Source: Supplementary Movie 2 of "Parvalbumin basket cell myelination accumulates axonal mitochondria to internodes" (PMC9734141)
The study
The authors use Cre-dependent viral sensors, patch-clamp and two-photon imaging in acute slices of mouse somatosensory cortex to ask how myelin relates to mitochondria and calcium in PV+ interneuron axons.

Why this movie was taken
It tests calcium in the axon cytosol, alongside recordings from mitochondria. One PV+ axon carrying cytosolic GCaMP6f (brighter when calcium rises) was imaged while about 100 action potentials were evoked from the cell body by a 700 ms current step. It corresponds to Fig. 7e, whose axon includes the axon initial segment, a myelinated internode and the first branch point; myelin was located afterwards by MBP staining. The file is one heatmap strip with a colour bar, dark blue (low calcium) to red (high). The regions, the ends of the axon and the stimulus time are not marked. No clock or scale bar is printed; calcium imaging in the study was at about 20 Hz, but the playback rate is not stated.

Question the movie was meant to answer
Does cytosolic calcium change along the axon during a spike train, and does any change differ between regions?

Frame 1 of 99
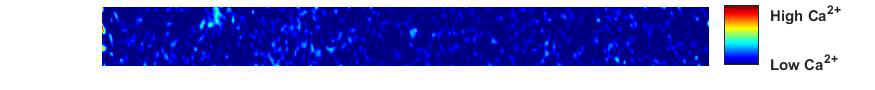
This PV+ basket cell is a fast-spiking inhibitory interneuron whose axon carries each action potential from the initial segment, through a myelinated internode, to its first branch point. Spikes begin at the initial segment, where sodium channels are dense, and myelin confines most current flow to the bare membrane at nodes and branch points. Each spike can briefly open voltage-gated calcium channels. In neurons generally, calcium that enters is bound by buffers, here including parvalbumin, then pumped out or taken up by organelles such as mitochondria. The train of about 100 spikes asks where entry outpaces this clearance: if channels sit mainly in exposed membrane, calcium should rise there and stay low under myelin, although diffusion along the axon could blur the border.

For now the axon appears to be at rest, with its cytosolic calcium held low: GCaMP6f signal is near the bottom of the scale along almost the whole strip. The scattered weak specks, including a slightly stronger cluster toward one end, do not form a continuous axon and are probably mostly noise in a dim, normalised signal, though a small local calcium elevation cannot be excluded from one frame. Nothing yet identifies the internode or branch point.

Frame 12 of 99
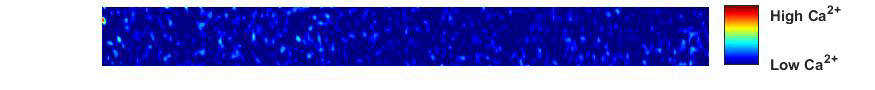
The axon is still at rest: its cytosolic GCaMP6f signal stays near the floor along the whole length, and no stretch of axon brightens as a continuous segment. Resting calcium is probably held low by pumps and exchangers balancing a small leak. Most specks move at random from frame to frame, as expected of noise. The strongest ones keep flickering at the extreme edge of the strip, where they don't spread into the axon, so they are poor evidence of calcium entry.

One correction: the stronger cluster noted earlier stayed in place for several frames before fading into the background, so it is less likely to be pure noise. It could be a small local calcium signal being cleared, or fluorescence from a neighbouring process or slight tissue movement. It did not spread and nothing similar followed, so it does not look like a response to a spike train. This quiet stretch gives the baseline for judging any later rise, and the internode still cannot be placed.

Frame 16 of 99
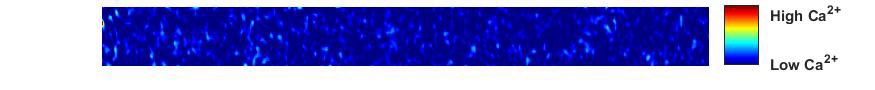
The axon has still not visibly responded: cytosolic GCaMP6f signal stays near its floor, and the faint specks along the strip rearrange from frame to frame without building into a lasting rise in any stretch. Any calcium leaking in at rest is probably being matched by extrusion and buffering, and the spike train has probably not begun, although small calcium entry below the sensor's detection limit would look the same.

The only stronger signal is at one end of the strip, where a patch reaches slightly farther inward than I described before, then largely collapses by the next frame. GCaMP6f typically takes a hundred milliseconds or more to dim after calcium falls. If each movie frame is one acquisition at about 20 Hz, that loss is too fast for a real calcium transient, so noise or slight tissue movement where the axon is dim is more likely. That end should be judged cautiously when a response comes.

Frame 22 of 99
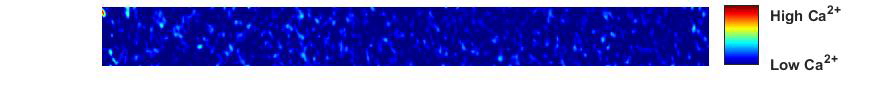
The axon remains at rest, with no lasting rise in cytosolic calcium along any stretch. GCaMP6f specks change position from one frame to the next, and the slightly brighter ones in the current frame are no larger than the earlier flicker, so they don't mark the start of a response. Spike-driven entry should instead raise the sensor signal in the same piece of axon over successive frames, because calcium entering during a train adds up faster than it is cleared and GCaMP6f dims slowly.

The strong signal at one end fails that test: it jumps along the border, grows briefly, nearly vanishes in the next frame and then reappears elsewhere. This strengthens the case for noise, probably where resting fluorescence is low and normalisation exaggerates small fluctuations. Weaker flicker just inside that end fits the same explanation. Calcium handling still cannot be compared between bare and myelinated axon.

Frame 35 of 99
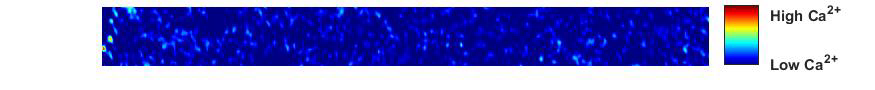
The axon is still at rest, with no stretch showing a sustained rise in cytosolic calcium. GCaMP6f specks keep rearranging. The loose group now visible a short way in from the noisy end is no brighter than earlier flicker and was absent from that spot shortly before, so it would have to persist and strengthen to count as calcium entry.

If each movie frame is one acquisition at about 20 Hz, this interval lasts roughly 0.65 s, almost as long as the 700 ms spike train. The train therefore probably hasn't begun, although a response below detection can't be excluded.

The strong signal at the end is more persistent than I described: it is present throughout this interval, with weaker spots just inside it. The individual spots still shift, however, and no front advances into the axon, which fits a standing noisy, dim zone better than calcium building up and spreading.

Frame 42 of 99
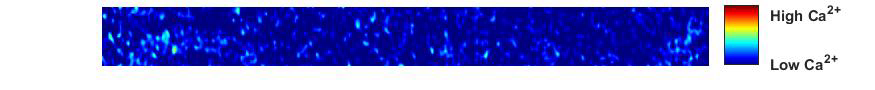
The axon may be just starting to respond: in the current frame GCaMP6f brightens in two separate places, a short stretch inside the noisy end and another near the opposite end, while the long stretch between them stays at its flickering baseline. Unlike earlier flicker, the signals cluster, with larger, brighter spots in the first stretch and a loose, connected patch in the second. Both appear abruptly within one frame, so persistence has to confirm them. The loose group I flagged last time failed that test, vanishing by the next frame.

If real, near-simultaneous onset at both ends argues against calcium diffusing from one site. Spikes cross this axon within milliseconds, so they could open calcium channels at both places almost together. The ends might then be the initial segment and branch point, with the quiet middle myelinated, but that is a guess. The strong spots at the extreme edge have faded in this frame, so they don't account for the new cluster.

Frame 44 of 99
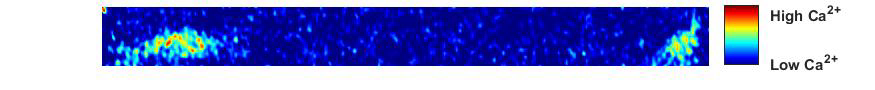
The axon is now clearly responding: calcium builds up at both ends while the long middle stretch stays at its resting flicker. GCaMP6f passes the persistence test, since the same two patches fill in and strengthen over two successive frames, the one inside the noisy end approaching the top of the scale in spots and the opposite one slightly less. The spike train has probably begun. At about 140 spikes per second, each 50 ms acquisition (if frames map one to one) would hold roughly seven spikes, so calcium entering through voltage-gated channels would add up before pumps and buffers could clear it.

The two patches rise together, so local entry at each site fits better than diffusion from one. Within the first patch, the flank facing the noisy end fills in with the core, while the flank facing the middle has barely begun to rise; entry there may be weaker, or calcium may have to arrive from the core. The same spikes must cross the middle if the far patch is responding to them, so that stretch probably lacks calcium entry or clears it well, as expected under myelin. A weaker sensor signal there remains possible.

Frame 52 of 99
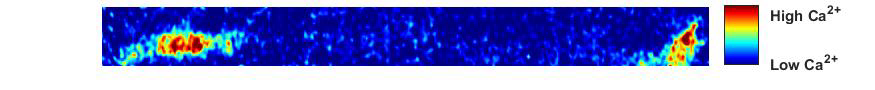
The axon keeps accumulating calcium at both ends, consistent with ongoing spikes admitting it faster than it is cleared. GCaMP6f climbs steeply over the first few frames, then gains more slowly as the cores of both patches reach the top of the scale; the far patch has nearly caught up. Entry may be approaching balance with extrusion and buffering, though a clipped scale or saturating sensor would also flatten the rise. If frames map one to one, about 0.5 s has passed since onset, within a 700 ms train.

Most of the middle still shows only flicker, but the margins facing it are filling late. The first patch's inner flank brightens up to a fixed, sharp limit and reaches half of its level about 0.1 s after the core, whereas the equally bright flank on the other side rose with the core. A thin, weaker arm also lengthens inward from the far patch. Calcium entering the cores and diffusing a short way along the axon, slowed by buffers and pumps, would give this lag; weak entry that builds up slowly would too. Both fit the edges of a myelinated internode, but its identity remains a guess.

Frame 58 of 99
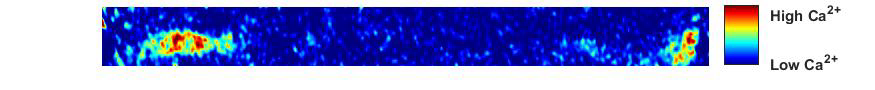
The axon has stopped accumulating calcium in its two brightest sites and is probably starting to clear it. GCaMP6f held near its peak in both patches at first, then the saturated cores shrank unevenly, with the far patch weakening most in the last two frames. If frames map one to one, about 0.8 s has passed since onset, so the 700 ms train has probably just ended. With entry stopped, pumps, exchangers and organelle uptake would lower calcium gradually, and GCaMP6f's slow dimming would delay the visible fall further. The decline is still small beside the flicker, so it needs to continue.

Calcium has meanwhile reached further in from the far end. The thin arm leaving the far patch now continues as a faint, arching stretch of axon toward the middle, which reached half its level roughly 0.3 s after the far patch and is at its brightest just as that patch weakens. Such a delay is expected of calcium diffusing inward from the far site, although weak, slowly accumulating local entry could look similar. The quiet stretch is therefore shorter than it first appeared. The intense speck in the rest of the middle lasted a single frame, so it is noise.

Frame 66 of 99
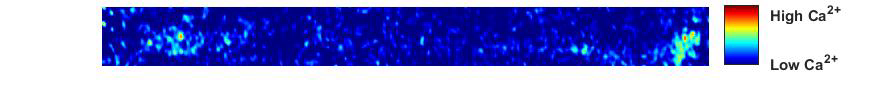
The axon is now clearing calcium at both ends, which confirms that net entry has stopped. GCaMP6f in both patches halves within about four frames, or 0.2 s if frames map one to one, then the two diverge: the first patch keeps falling to about a quarter of its peak, as scattered weak spots, while the far patch holds near half. Buffers, membrane pumps and exchangers, and organelle uptake probably share the work, but cytosolic signal can't separate them, and the sensor's own unbinding slows the visible decay. Because the early fall is similar, the far patch may differ mainly in what holds calcium up later.

The faint arching stretch inward of the far patch keeps almost its full signal while both patches halve, then dims too. That late fall matches its late rise and fits calcium still arriving from the far site. Averaged over these frames, the middle itself carries a barely detectable rise along a thin line where the axon would run, about 2% of the patches' peak and invisible in single frames. So a little calcium spreads or enters there, but far too little to account for the loss from the patches, and local removal still explains most of the clearance.

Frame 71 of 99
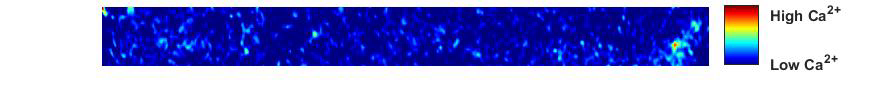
The axon has cleared most calcium from the first patch, while the far patch is still clearly elevated. GCaMP6f in the first patch thins over several frames from a connected cluster to spots that barely exceed flicker, about a tenth of its peak, and its tail is no longer distinct. The far patch falls at first but still holds about 30% of its peak. It varies in shape and brightness but stays in place; its bright core in the current frame is too brief to suggest renewed entry.

If frames map one to one, this is roughly 0.7 s after the train probably ended. In cerebellar boutons GCaMP6f fluorescence halves in about 0.13 s after ten spikes (PMC12045362), so the sensor's own decay is unlikely to explain all the remaining signal. The far site may have taken in more calcium, or may have less pump-bearing membrane per volume, as a thicker branch point could; a clipped peak could also mislead. The arching stretch inward of it is fading and the middle shows nothing visible in single frames, so little of the calcium leaving the patches passes along the axon.

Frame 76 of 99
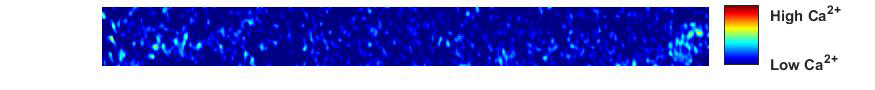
The axon is in the slow, late phase of calcium clearance, with the far patch still ahead. GCaMP6f there stays a connected patch in the same place throughout and holds near a third of its peak; its bright core wavers, then drops to a dimmer, looser cluster in the current frame, a fall that needs to persist. If frames map one to one, this is about 1 s after the train probably ended.

The first patch also keeps a small calcium residue, about a tenth of its peak. Weak spots recur across it in every frame, denser than in the middle, and together they still trace the outline of the earlier response, which the flicker before the train did not. In cerebellar basket and stellate cells, parvalbumin speeds the early fall in calcium (PMC7285523); later release of what it bound could prolong a low tail, but that is not tested here. The middle still shows only changing flicker in single frames, so the remaining calcium isn't visibly spreading into it.

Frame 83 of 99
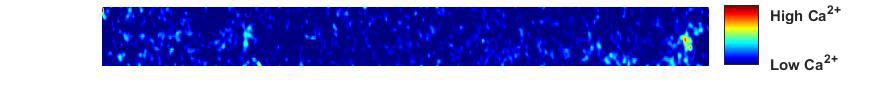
The axon is losing calcium only very slowly now: GCaMP6f in the far patch stays connected and in place, and the drop flagged last time largely persists, leaving it about a quarter dimmer on average than before and at roughly a quarter of its peak. Within this stretch it wavers without a further net fall. If frames map one to one, this is about 1.3 s after the train probably ended. That is late for sensor decay alone, and since this site was quiet before the response, a steady bright background is unlikely too. Slow release from buffers such as parvalbumin or from organelles, or weak local extrusion, could hold calcium up, but a small focus shift could mimic this.

The first patch keeps only sparse, shifting spots. In the current frame a brighter cluster appears where its tail meets the quiet middle, together with an intense far core. A stray spike could admit calcium at both sites, but the rest of the first patch does not brighten, so single-frame noise is likelier. The middle remains at its flickering baseline.

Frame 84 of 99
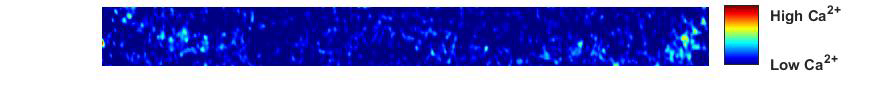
The axon shows no clear change in calcium handling over this single step: the far patch keeps its residual calcium, and the rest stays near baseline. GCaMP6f at the far site holds its core in the same place, slightly less intense but with more signal around it, so this is redistribution within the flicker rather than clearance or new entry.

The cluster where the first patch's tail meets the middle has largely gone after one frame. GCaMP6f should dim more slowly than that if calcium had really entered, which supports noise over a stray spike. Weak spots have instead appeared inside the first patch, where the response was seen. They could reflect a small calcium residue there, but they are far below the spike-train response and must persist to count. The middle still shows only scattered flicker, with no sign of calcium arriving from either side.

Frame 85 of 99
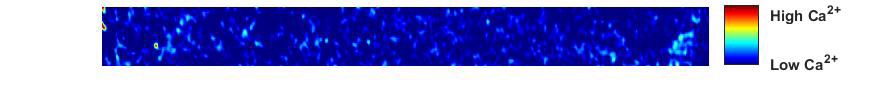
The axon still holds some calcium at the far site and sits near baseline elsewhere, with no convincing change over this single step. GCaMP6f in the far patch loses its intense core but remains a connected, weaker cluster in the same place. The patch has wavered by this much from one frame to the next without a lasting fall, so this drop is not yet evidence of faster clearance. If calcium really is falling there, extrusion would be overtaking whatever slow buffer or organelle release has been sustaining it, and the patch should stay dim in the frames that follow.

The cluster of weak spots inside the first patch mostly fails its persistence test: it breaks up within one frame, leaving scattered spots in new positions. That weakens the case for residual calcium in that cluster, though a small, diffuse residue across the patch could be hidden in the flicker. The middle again shows only changing specks, so there is still no sign of calcium spreading into it.

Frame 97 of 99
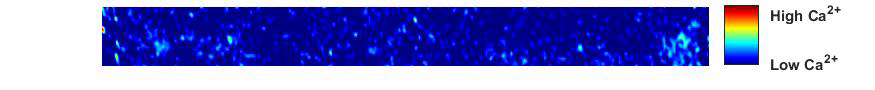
The axon stays close to rest, except at the far site, where calcium remains raised about 2 s after the train probably ended, if frames map one to one. The weakening flagged last time did not persist: GCaMP6f there brightens again, wavers, then loosens into a dimmer cluster without an intense core, and over the whole interval it averages a little over a fifth of its peak. Clearance is therefore very slow at best; slow buffer or organelle release, or weak extrusion, could sustain this tail. The patch keeps the outline it had at its peak and the thin stretch inward of it also stays faintly raised, so focus drift alone is a less likely cause.

The first patch shows no sustained change and retains only about 5% of its peak. Its compact weak cluster in the current frame was not there shortly before, so it is not evidence of new entry.

The middle is back at its baseline, even when the late frames are averaged, so the trace of calcium that appeared along it around the end of the train has gone. Overall, the train raised calcium strongly in two restricted regions, with a small, late spill toward the stretch between them, consistent with entry in bare membrane flanking a myelinated internode. The MBP map must confirm those identities, and weak sensor signal could hide a larger rise in the middle.

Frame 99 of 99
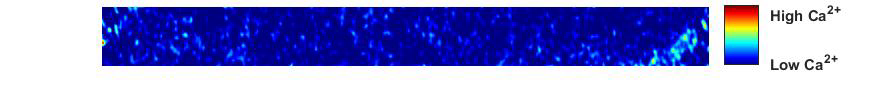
The axon ends the movie with calcium still raised at the far site and no clear sign of further clearance there. GCaMP6f in the far patch tightens into a slanting band over these two steps and regains brighter spots, so the loosening noted last time was another waver. The patch had the same slant at the height of the response, so the band probably follows the axon itself, perhaps a branch, rather than a new event. Its slight reach inward in the current frame follows the thin arm that filled during the train, but is too brief to show calcium spreading again.

In the first patch, the compact weak cluster disappears within one step, faster than GCaMP6f would normally dim, so it was probably noise. The middle keeps only flickering specks. The train therefore raised calcium at two separated sites, with lasting recovery differences between them. Myelin limiting entry in the middle remains the likeliest reading, but one axon without its MBP map cannot prove it.

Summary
This PV+ axon carries each spike from its initial segment through a myelinated internode to a branch point. Spikes can open voltage-gated calcium channels, while buffers, pumps and organelles remove the calcium that enters. No clock is shown, so times assume one frame per 20 Hz acquisition. Calcium stayed near baseline until about frame 41 (2 s). GCaMP6f then rose almost together in two separated stretches from frames 42–44, climbed steeply, slowed by frame 52 (2.6 s) and began falling around frame 58 (2.9 s). This duration roughly matches the 700 ms spike train. The margins facing the middle filled later: the first patch's inner flank by about 0.1 s, and a thin arching stretch inward of the far patch by about 0.3 s. Both patches halved within about 0.2 s of starting to fall. The first then dropped to about a quarter of its peak by frame 66 (3.3 s), a tenth by frame 71 and 5% at the end; the far patch still held over a fifth at frame 99 (about 5 s). The long middle showed only flicker in single frames, and averaging reveals a rise of about 2% of the patches' peak, late in the train and just after it. Local entry and local removal therefore explain most of the pattern, with a small inward spread or weak slow entry at the margins. The middle is probably the myelinated internode.

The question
Yes for this axon, with limits. Cytosolic calcium clearly changes: compare the resting axon in frames 1 and 35 with frames 44–58. The change also differs by region, because two separated stretches rise strongly while most of the middle does not; frames 52–58 show this best. The movie does not mark the myelin, but the authors' legend places significant responses in the initial segment and first branch point and none under the myelinated internode, which fits the two patches and the quiet middle. It does not say which end is which. In pyramidal axons, spike-evoked calcium signals in the internode are likewise about ten times smaller than in the initial segment and nodes (PMC7380941). Weak sensor signal could hide a somewhat larger rise in the middle. Nor can one axon separate reduced entry under myelin from faster clearance there.

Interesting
1. The far site keeps a long calcium tail. Its early fall resembles the first patch's, but it then holds near a third and later a fifth of its peak (frames 71–99). It could release calcium slowly from parvalbumin or organelles, or extrude it poorly. In the companion movie of another axon, mitochondrial calcium at the branch point also stays raised to the end, so mitochondria could contribute. The difference is fairly certain, its cause is not. Repeat trials with a calcium-insensitive dye, then test parvalbumin-deficient axons or blocked mitochondrial uptake and release.

2. Calcium reaches the margins of the middle late, while the first patch's outer flank, of similar brightness, rises with its core. Diffusion from the cores fits the lag; weak entry that accumulates slowly would too. The lag is fairly certain at the first patch, less exact at the fainter far stretch. Align it with MBP and paranodal staining, and image faster with a low-affinity indicator.

3. A faint rise follows a thin line across the middle around frames 49–75 and is gone by frames 85–99. It could be calcium spreading under the myelin or a little entry there; in pyramidal axons, calcium signals also extend beyond nodes, and whether channels sit there is unsettled (PMC12440785). Low confidence, since it appears only in averages; average many trials and map calcium channels under the myelin.

